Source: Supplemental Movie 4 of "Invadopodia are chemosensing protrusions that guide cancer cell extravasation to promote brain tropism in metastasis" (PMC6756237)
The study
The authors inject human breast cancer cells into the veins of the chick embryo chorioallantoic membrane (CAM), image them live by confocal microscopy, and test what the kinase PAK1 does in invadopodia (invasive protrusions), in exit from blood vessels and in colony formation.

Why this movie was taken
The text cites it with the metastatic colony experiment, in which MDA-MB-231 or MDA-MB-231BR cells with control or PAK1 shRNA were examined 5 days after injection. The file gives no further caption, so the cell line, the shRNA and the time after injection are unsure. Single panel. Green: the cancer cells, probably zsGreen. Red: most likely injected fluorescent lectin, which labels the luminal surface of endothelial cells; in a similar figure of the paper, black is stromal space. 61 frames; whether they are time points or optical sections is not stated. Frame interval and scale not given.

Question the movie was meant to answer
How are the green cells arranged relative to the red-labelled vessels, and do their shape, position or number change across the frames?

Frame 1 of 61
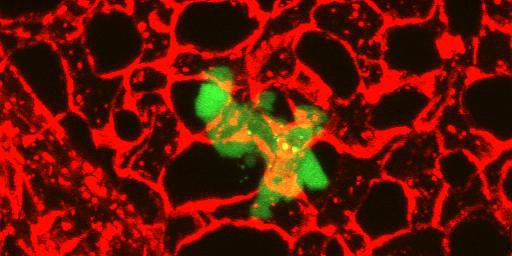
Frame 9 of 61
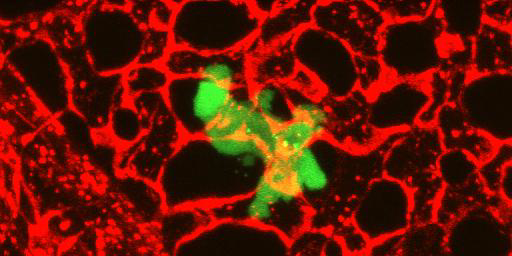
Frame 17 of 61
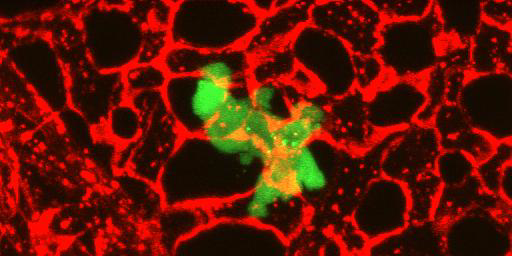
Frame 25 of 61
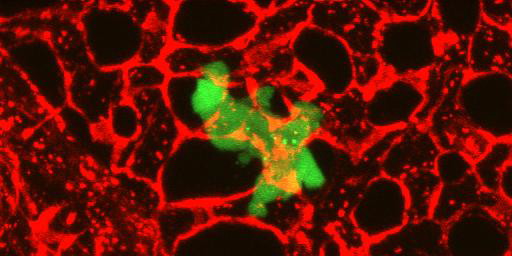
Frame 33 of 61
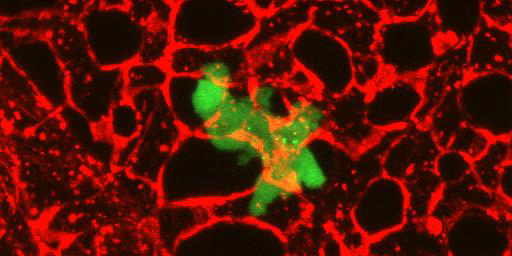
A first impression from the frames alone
Vessel wall touching the cancer group remodels from a smooth U to a pointed V and thins on the cancer-cell side. Seen: at frame 1 the wall is a thick, smooth, sagging band. By frames 17-25 it dips to a cusp with diffuse lectin spilling toward the channel; by frames 33-41 its cancer-side limb is thin and the cusp is a frayed patch; by frames 45-61 a thick oblique limb remains and the cusp sits closer to the group. The notes call the walls fixed apart from the one under the lower lobe. Inference: an endothelial sheet beside the group may be folding, retracting or turning face-on, perhaps pulled by the cells. Slow focus tilt is the main alternative.

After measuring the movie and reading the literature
Vessel wall beside cancer cells flexes, as elsewhere
One capillary wall beside a group of cancer cells sags to a point, then partly recovers and dims during the movie, but most walls elsewhere in the same field shift as much or more and the end touching the cells stays still, so the movie gives no sign that the cancer cells cause it.

What is missing comes first: no z-stack, endothelial marker or tumour-free field is available, so the cause of the wall's change cannot be tested directly. What can be tested is whether the wall is unusual in its own movie, and it is not.

The wall is one lectin-lined partition of the CAM capillary plexus. After drift correction it goes from a smooth U to a pointed V, deepest around frames 24-26, then flattens and partly recovers. Its lowest edge moves from y 157 to 166, to 153 and back to 158; sag depth runs 18, 27, 17, 20.5 px, against about 1 px of noise. The reader saw the shape correctly, but it is a fluctuation, not a one-way remodelling.

Three results speak against the cells. The wall end touching them moves 1 px while the middle, 30-60 px away, moves 8-11 px, and the green edges stay within 1-3 px. Thinning is not confined to the cancer side: bright area falls to 0.70 on the left limb and 0.66 on the right, mid-range for the field. And 17 of 21 non-overlapping windows elsewhere, including 8 of 8 far from the cells, shift at least as much (15 of 21 and 8 of 8 after affine correction). The reader's own refutation test, remote walls changing too, is met for size of shift and for dimming; the exact U-to-V shape was not counted elsewhere.

Some results go the other way. The left limb stays dim at its peak. In the sister movie shifts are larger near the cells (r=-0.30 to -0.35, 20 windows), opposite to this movie (r=+0.26 to +0.41). The window measure is capped at 8 px and may lock onto neighbouring walls, inflating the counts.

The best reading is ordinary flexing of a perfused plexus plus some depth or brightness drift (about 85%). A uniform stretch or shear explains only 4-10% of the wall shifts, and sag is out of step with brightness, so focus alone is unlikely.

The file is probably mislabelled. Caption 4 describes a depth stack of colonies, which is the file called 5A; other files fit a shift of one. This file is then most likely Movie 3B, 30 min of PAK1-knockdown cells hours after injection.

The parts of the paper seen do not report wall shape. Endothelial remodelling around arrested tumour cells is known in zebrafish, and slow remodelling of the CAM mesh is known without tumours. The original stacks with tumour-free fields would settle the rest.

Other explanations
1. Cancer cells pull or remodel this wall (about 7%). For: the wall meets the group; its limb next to the cells stays dim; the sister movie has larger shifts near cells. Against: the end at the cells moves 1 px (x=325) and 3 px (x=340), mid-wall 8-11 px (x=357-385); the green edges stay within 322-325 and 327-328 px; the sag does not head toward the cells and it reverses. A weak or indirect effect was not tested: no stacks, no endothelial marker, no matched field without cells.
2. Pure focus tilt or change in the projected range, no real motion (about 6% as the whole cause). For: the red and green dip. Against: sag out of step with brightness; several large islands, e.g. (30,215), (60,340), (45,410), keep area to about 10%, though thresholded areas of others jump when regions merge; an affine field (uniform stretch or shear) explains only 4-10% of wall shifts. Uneven depth drift in a curved plexus remains possible as a part.
3. Optical sections rather than time (about 2%). Against: the caption's colony depth stack is another file; islands and cells here persist through 61 frames, and 61 frames fit 30 s for 30 min.

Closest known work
Nearest opened: PMC8222393 (passages): zebrafish endothelium remodels around arrested tumour cells by 3 h and enwraps them. Same: endothelium beside arrested cells, hours after injection. Differs: there the change is centred on tumour cells and counted in many embryos; here the wall end at the cells is still.
PMC8669669 (opened, passages): CAM capillary mesh and tissue islands remodel over up to 33 h, imaged every 5-7 h. Same: the mesh, no tumour needed. Differs: hours, not minutes.
PMC2911408 (opened, passages): blood flow relates to pillar shape in day 13-16 CAM. Same: tissue and stage. Differs: no minute-scale wall flexing in the passages read.
PMC5413977 (abstract only): breast cancer cell extravasation in the CAM; invadopodia, not wall shape.
PMC13529746 (abstract only): VE-cadherin dynamics in zebrafish brain extravasation.
Left as new: only the minute-scale, several-pixel flexing of CAM capillary walls in two movies, of untested cause.

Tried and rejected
Patch correlation f4 to f58: target 0.60-0.91, spread over the middle of the field distribution. Ridge tracking by band centre could jump between walls, so it was repeated with profile correlation, with a 1 px noise floor (95%) and a synthetic control: an imposed 7 px V read as 4.5 px, 0 elsewhere; it sees such a change but underestimates it. Non-overlapping windows were then counted, with affine drift removed; its 8 px search limit is a weakness. Splices or repeats: consecutive differences are even (13-17), none near zero. Saturation (7.5% of red pixels at the start, 3% at the minimum) exaggerates early thickness. Islands whose threshold regions merge were not used.

